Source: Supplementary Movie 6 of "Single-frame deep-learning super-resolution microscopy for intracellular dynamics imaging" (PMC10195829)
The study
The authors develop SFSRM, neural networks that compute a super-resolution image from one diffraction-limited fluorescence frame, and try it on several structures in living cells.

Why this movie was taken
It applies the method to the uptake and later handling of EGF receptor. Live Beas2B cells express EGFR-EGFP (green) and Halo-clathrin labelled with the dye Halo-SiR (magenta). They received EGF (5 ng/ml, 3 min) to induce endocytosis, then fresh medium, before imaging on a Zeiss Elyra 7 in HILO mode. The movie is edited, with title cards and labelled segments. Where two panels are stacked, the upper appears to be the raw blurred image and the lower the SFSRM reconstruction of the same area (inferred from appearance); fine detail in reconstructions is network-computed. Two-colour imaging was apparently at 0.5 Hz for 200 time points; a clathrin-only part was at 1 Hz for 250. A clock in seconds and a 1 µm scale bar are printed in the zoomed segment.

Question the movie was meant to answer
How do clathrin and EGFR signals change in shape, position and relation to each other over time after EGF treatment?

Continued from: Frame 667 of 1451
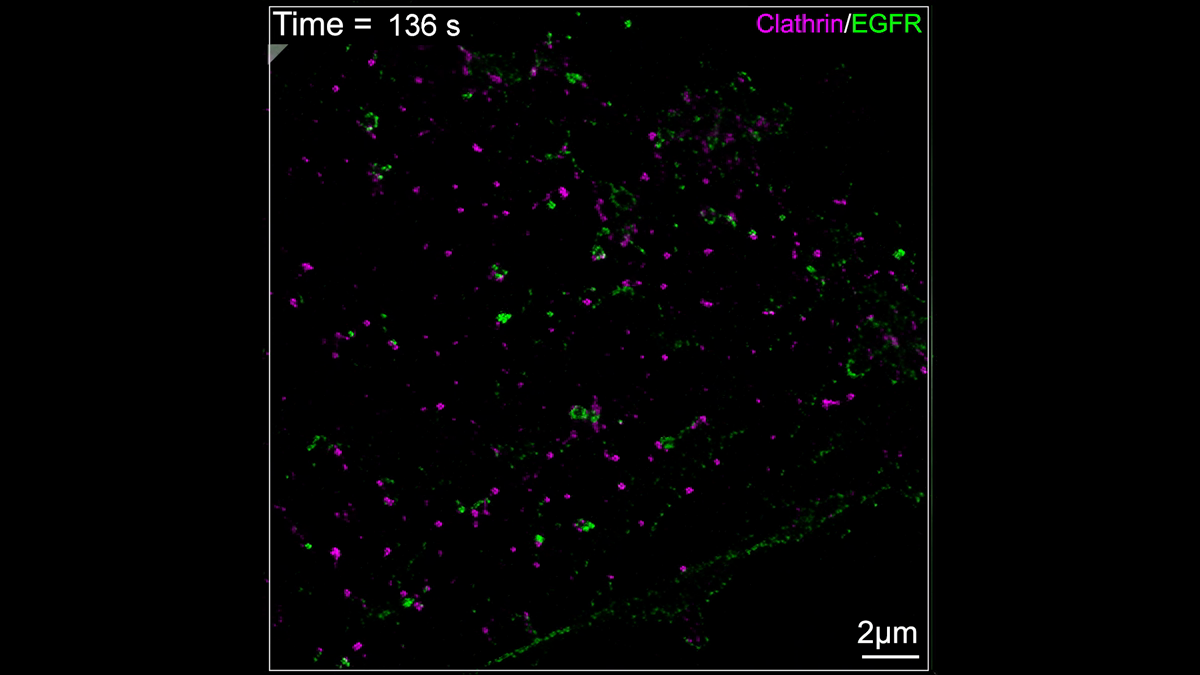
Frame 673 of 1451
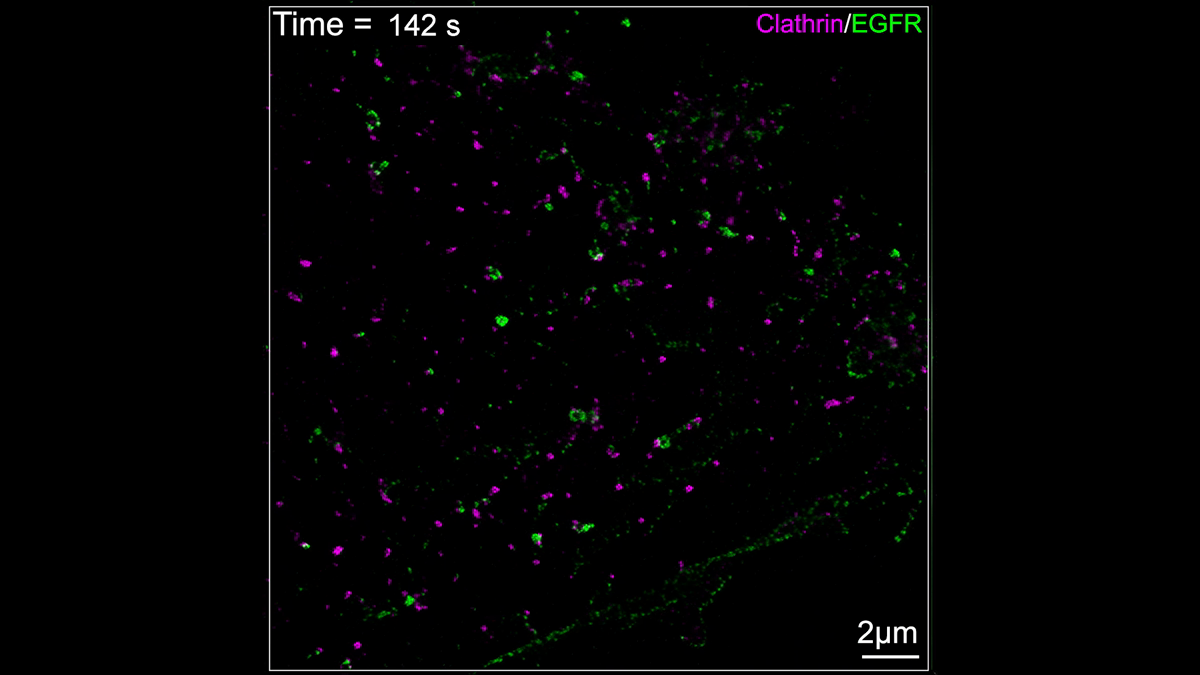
The cell completes one endosome's separation while most clathrin spots stay put. The compact body released at 136 s lengthens and shifts about 0.4 µm by 142 s, so its centre now lies about 0.9 µm from the inner ring with no EGFR between them. Its clathrin barely moves but still lies close beside it, so the body has slid along its patch or past an anchored pit. A thin EGFR line briefly joins it to another clathrin spot at about 140 s, perhaps a trailing tubule drawn from the same membrane.

Another endosome keeps clathrin on one side, and a beaded line of EGFR now runs more continuously from it to clathrin about 1.4 µm away. This may be a tubule, the kind that carries receptor back to the surface in other cells, but a row of separate vesicles would look similar.

The touching pair seems bridged at 140 s but separable again at 142 s, so fusion is still not shown.

At the cell margin, a thin EGFR-lined process is visible by 140 s and remains at 142 s. It is probably a filopodium or ruffle edge, showing that receptor still lies at the surface.

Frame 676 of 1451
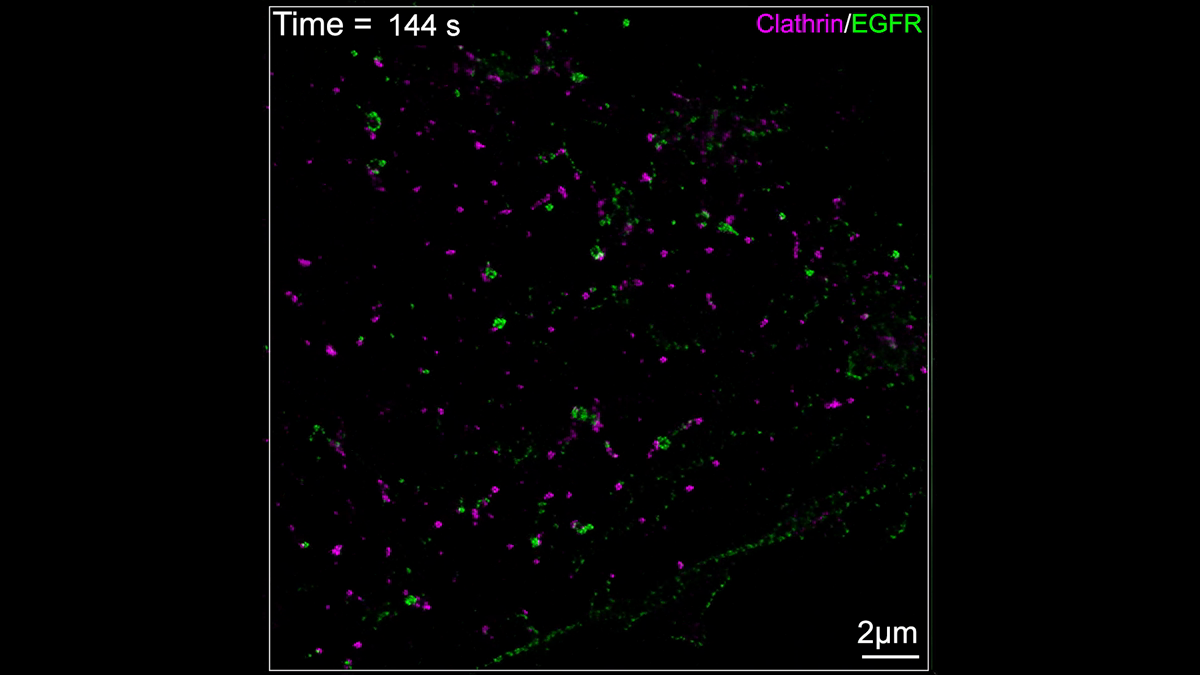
The cell changes little in these 2 s, but its endosomes keep the same arrangement, which helps separate lasting structure from reconstruction noise. The beaded EGFR line still runs from its endosome to the clathrin about 1.4 µm away, with gaps that have shifted. A line that holds its course between time points fits a tubule better than separately drifting vesicles, although vesicles queued along one microtubule remain possible. Clathrin persists at the endosome and along the line's far part, perhaps as small sorting or recycling coats, though nearby pits could contribute.

The touching pair keeps its half-micrometre spacing and its clathrin on the same side. Their EGFR outlines abut again after looking separable at 142 s, so this back-and-forth is probably noise, and fusion is still not shown.

Most isolated clathrin spots keep their places, and the EGFR-lined processes remain at the cell margin, so receptor still lies at the surface.

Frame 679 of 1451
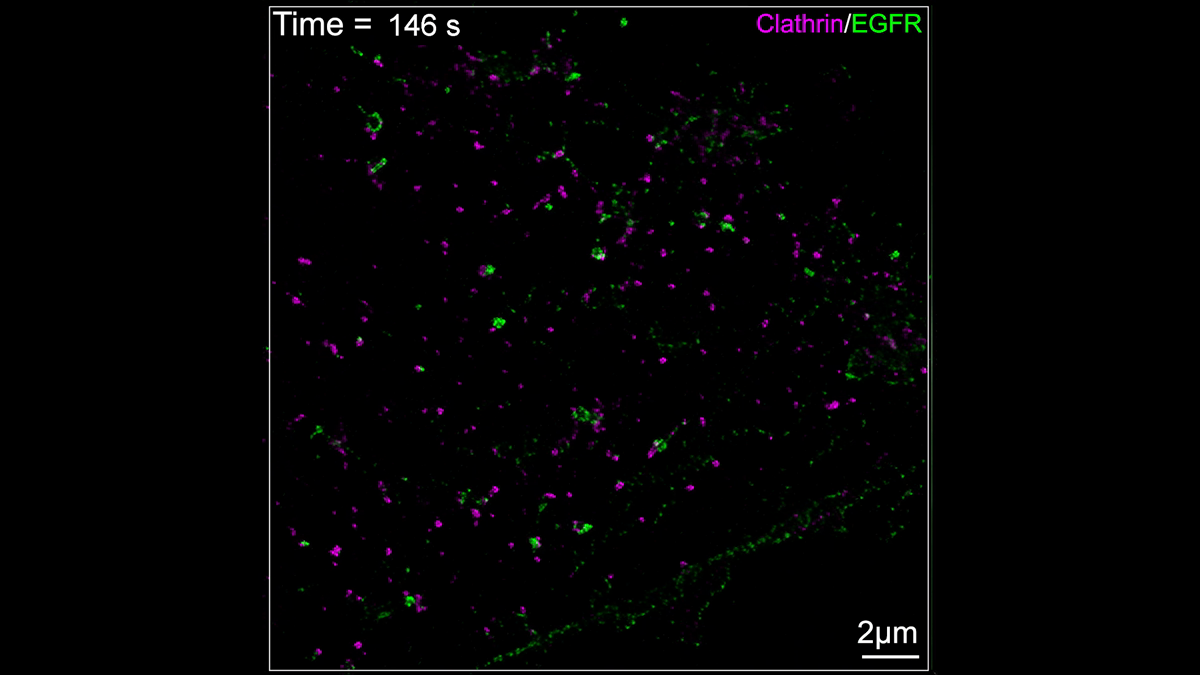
The cell reshapes a few receptor-bearing endosomes in these 2 s without moving them far. Near the side of the cell away from the margin, an incomplete EGFR ring becomes a narrow rod about 0.6 µm long, while the larger ring beside it stays put but opens on one side. Elsewhere, an elongated EGFR body loses its short tail and looks compact beside clathrin. Motor pulling, membrane tension or rotation could reshape endosomes this fast, but reconstruction noise could also do so, and one step cannot decide.

The beaded EGFR line now looks thinner and runs at a steeper angle, no longer clearly reaching the far clathrin spot. A flexible tubule could swing this way, but the result weakens my suggestion that this clathrin coats its far part.

Two small EGFR spots keep clathrin directly alongside, one shifting slightly with it, as receptor in a pit or coated carrier might. The touching endosomes keep their half-micrometre spacing, so fusion remains unproven.

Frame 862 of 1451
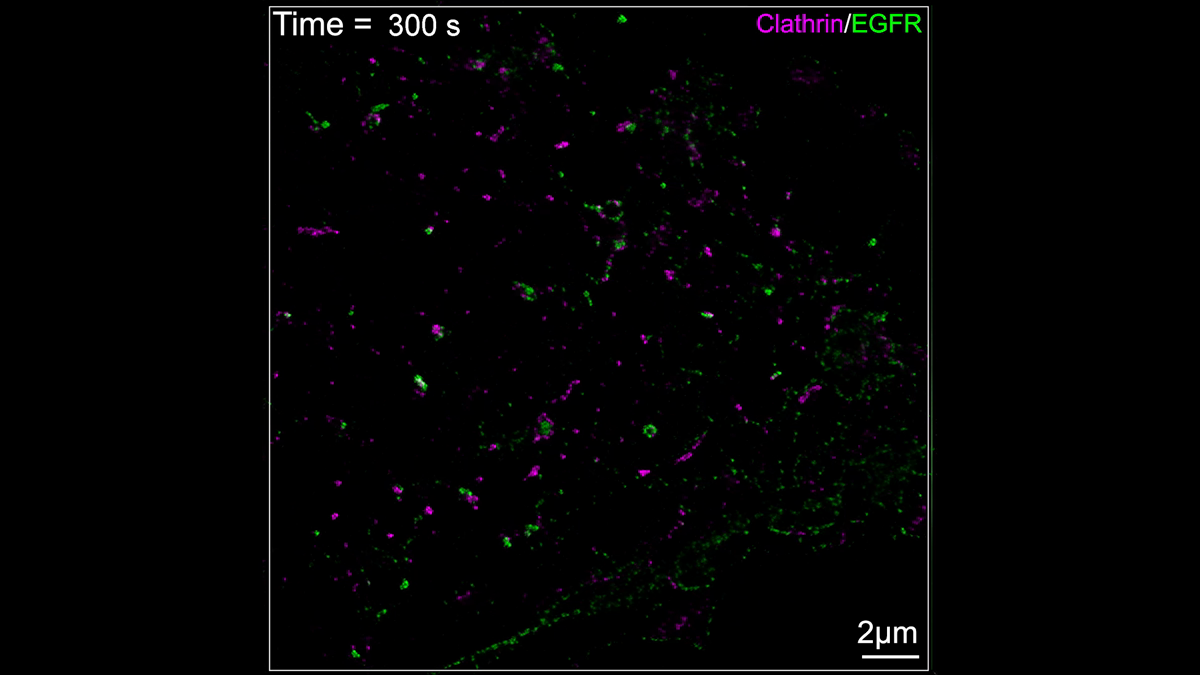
The cell is remodelling its endosomes over these two and a half minutes. The touching pair still has two EGFR lobes at 172 s and forms one ring by about 188 s, but an EGFR lobe projects from it again from about 204 to 248 s before it looks like a single body until 300 s. Fusion is the likely reading, though when it finished is uncertain. Clathrin stays around this body as its shape changes, further evidence for an endosomal coat.

The endosome with the beaded EGFR line loses it by 148 s, keeping only a short pointed tip with clathrin on it, as if a tubule retracted or pinched off. Its clathrin later shrinks to almost nothing by 300 s, while nearby clathrin remains, so bleaching alone cannot explain it. Elsewhere, an EGFR body travels to a smaller clathrin-associated one and meets it just before 300 s.

Clathrin spots that kept still over seconds now drift slowly inward from the margins, at roughly 4–6 nm/s in the outer regions. The direction differs between regions, so stage movement alone would not do it; the lower cortex or membrane probably flows centripetally. The spots are dimmer but no fewer. Several EGFR-poor clathrin rods, up to about 1.4 µm long, may be flat lattices or clathrin-bearing tubules.

At the margin, an EGFR-lined loop extends by 198 s and is gone by 224 s, consistent with ruffling.

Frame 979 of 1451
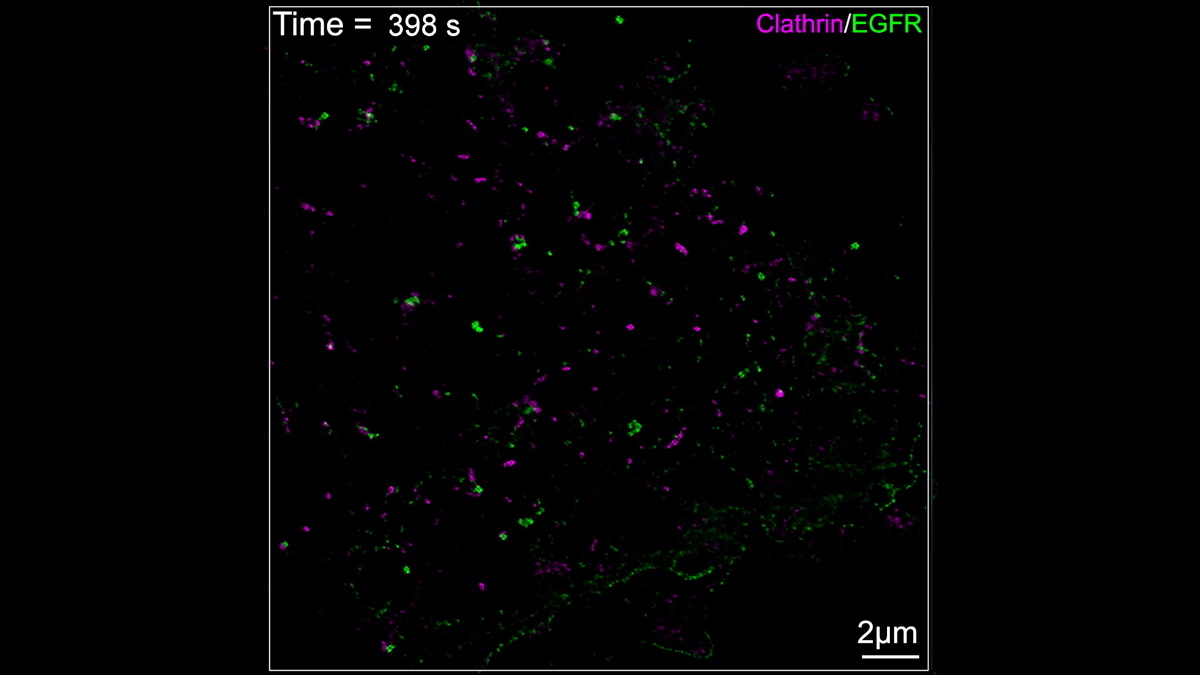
The cell handles its receptor-bearing endosomes individually: one loses clathrin and then travels. After the meeting at 300 s, a compact EGFR body overlaps clathrin with a smaller EGFR spot about 0.6 µm away. The compact body has little clathrin by about 330 s and almost none by 350 s, then moves about 3 µm away from the folded margin by 398 s, fastest between 364 and 380 s. Coat loss before a motor-driven run would fit, but in other cells clathrin comes and goes on EGF-bearing endosomes in waves with ESCRTs (PMC6062606), so the loss may belong to sorting instead. Another endosome moves about a micrometre with its clathrin attached, so shedding is not required for travel. An EGFR line nearly 2 µm long runs from that endosome at a single time point, 364 s, and a small clathrin-bearing EGFR body lies near its far end 2–3 s later. A tubule may have broken off, or a fast carrier may have passed.

The clathrin-wrapped body, probably the fused pair, loses its compact EGFR core. Looser EGFR beads spread beside it by 350–364 s and are weak by 398 s, while clathrin remains. Tubulation and sorting, or movement out of focus, could explain this.

One EGFR-poor clathrin rod persists throughout, favouring a flat lattice. Clathrin spots go on drifting inward, and receptor-lined folds at the margin keep rearranging, so EGFR remains at the surface.

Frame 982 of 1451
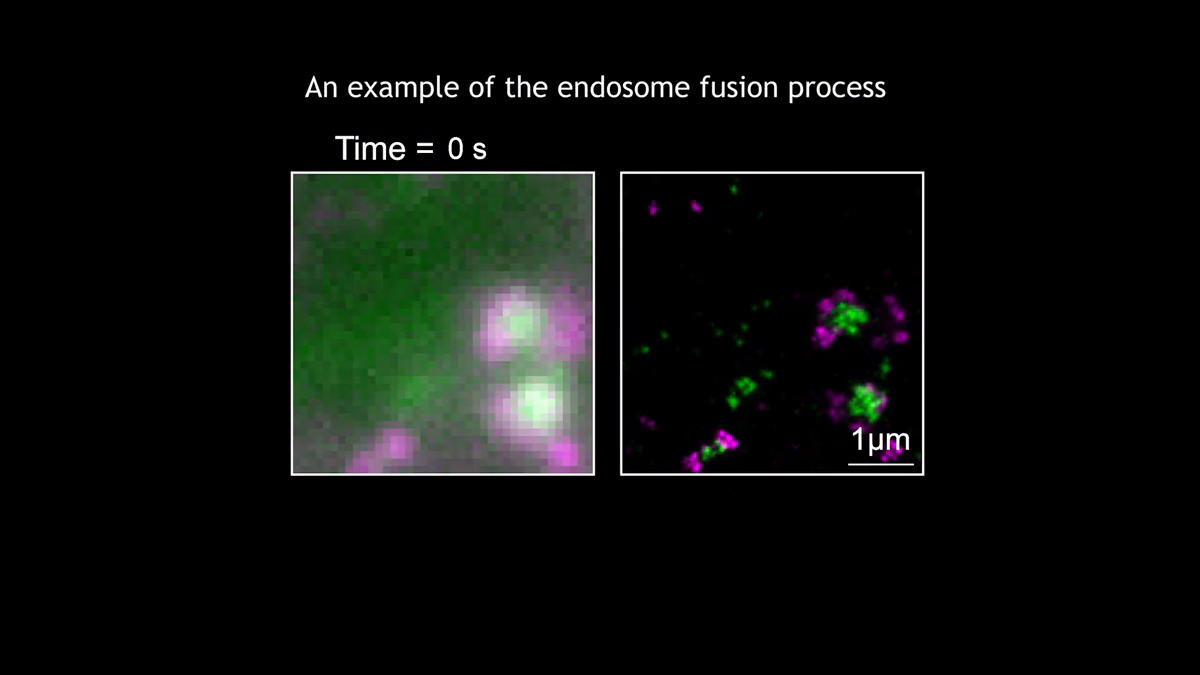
The cell has two receptor-filled endosomes side by side but still separate, each with clathrin against it. Their EGFR centres lie about 1.3 µm apart, and both bodies are distinct in the blurred image too, so the gap is not a product of reconstruction. Clathrin partly wraps the inner endosome's EGFR core and lies along one side of the other's, with some overlap. That fits patches on endosomal membrane better than coats enclosing single vesicles, since each EGFR core is about 0.6 µm across. A separate clathrin arc nearby may be a neighbouring pit or another endosome.

The clock returns to 0 s because this enlarges the wide two-colour field from its start, and these are the two endosomes already followed into contact there. It is therefore not a second, independent case. The authors call it endosome fusion, but no contact or merging is visible yet. Clathrin lies on both bodies here, whereas from 44 s it was mainly on one, so a redistribution should come first. Convincing fusion would need the EGFR bodies to join and then stay and move as one.

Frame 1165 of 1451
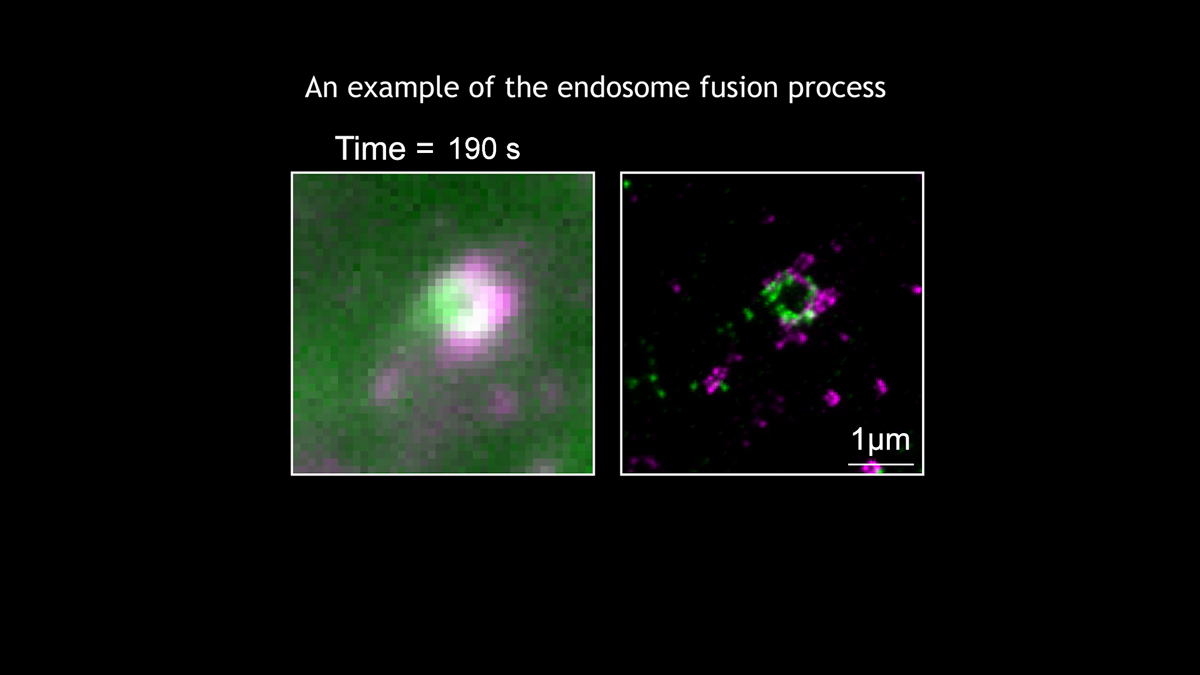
The cell brings the two receptor-bearing endosomes together and probably begins to fuse them by 190 s. First, clathrin is redistributed: the inner endosome parts from the clathrin beside it by about 18–30 s, and that clathrin comes to lie against the other endosome. It may have passed between them, or may belong to the second one. Both then move. The clathrin-poor body ends about a micrometre from where it began, while the clathrin-bearing one travels about 1.6 µm to come alongside by 56 s. They close from about 1.6 µm to touching by 128 s, stay an elongated double body through 182 s, then become one EGFR ring with a dark centre at 188–190 s. The early moves probably reflect motor-driven travel; the slower contact, docking before SNARE-driven merging.

The new ring is about 0.75–0.85 µm across, against roughly 0.6–0.7 µm for each partner, about what pooling their membranes would give. Rounding into one ring argues against mere overlap. But content mixing was not tested, the rim is network-computed, and the blurred image at 190 s still shows an EGFR shoulder on the clathrin-poor side, so merging may be incomplete. Clathrin remains mostly on its partner's side, so the coat has not spread around the merged membrane.

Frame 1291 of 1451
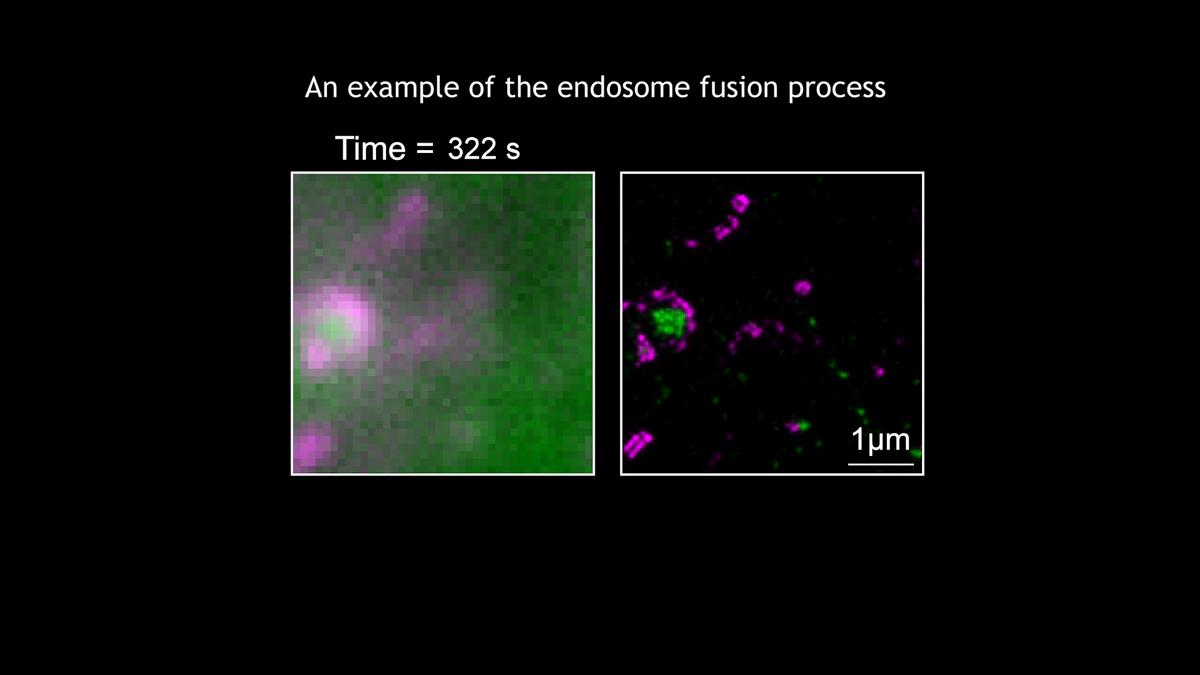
The cell has kept the joined endosome as one body, but rearranged its receptor and clathrin. An EGFR lobe with little clathrin projects from about 204 to 248 s and is gone by 256 s, so full merging may have come only then, or a tubule may have retracted.

From 278 s clathrin encircles the EGFR, which by 322 s is a core about 0.5 µm wide inside a clathrin rim about 1 µm across. The blurred image shows this layout too. If the rim marks the limiting membrane, receptor has probably concentrated inward. In other cells, Hrs and clathrin share endosomal sorting domains, and clathrin there is needed for efficient packing of EGFR into intraluminal vesicles by ESCRTs (PMC6062606). A shrunken endosome among nearby coats could look alike, and one separate clathrin spot does come alongside.

The endosome shifts about 1.9 µm after 212 s, but neighbouring clathrin spots drift nearly 0.9 µm likewise, part of the inward drift seen in the wide field, so only about half is its own travel.

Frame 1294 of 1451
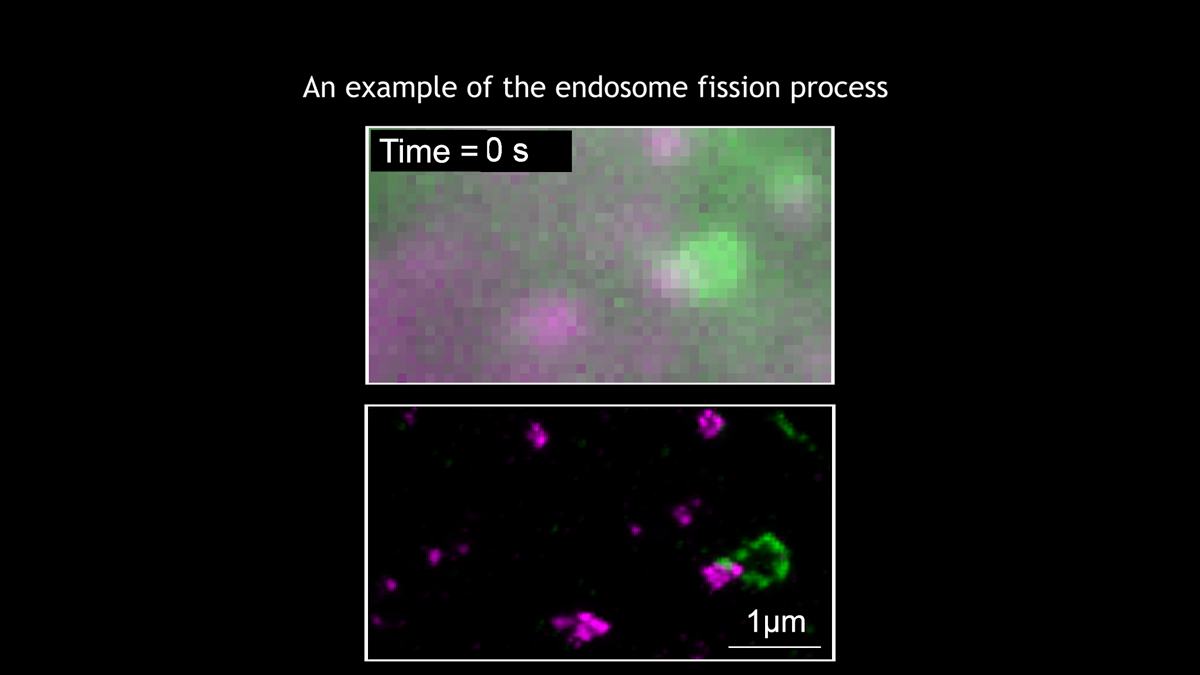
The cell holds one large receptor-bearing endosome with clathrin at one end, and no division is visible yet. This enlarges the wide two-colour field again, starting about 14 s into it and nearer the margin than the fused pair, so it is the earlier history of the endosome seen stretching and parting there. EGFR outlines a ring roughly 0.6 µm across that narrows toward a clathrin cluster about 0.4 µm wide, as if the membrane were drawn out there. The blurred image also shows clathrin overlapping one side of the EGFR body, so this polarity is not only network-computed, though the tapered shape may be.

In other cells, receptor is sorted into endosomal buds or tubules, which actin, motors and dynamin help sever, and clathrin can mark such exits as well as the patches that retain receptor for degradation. A pit beside the endosome could look similar.

Most nearby clathrin spots lack obvious EGFR. Convincing fission would need an EGFR-bearing piece to separate and then move independently.

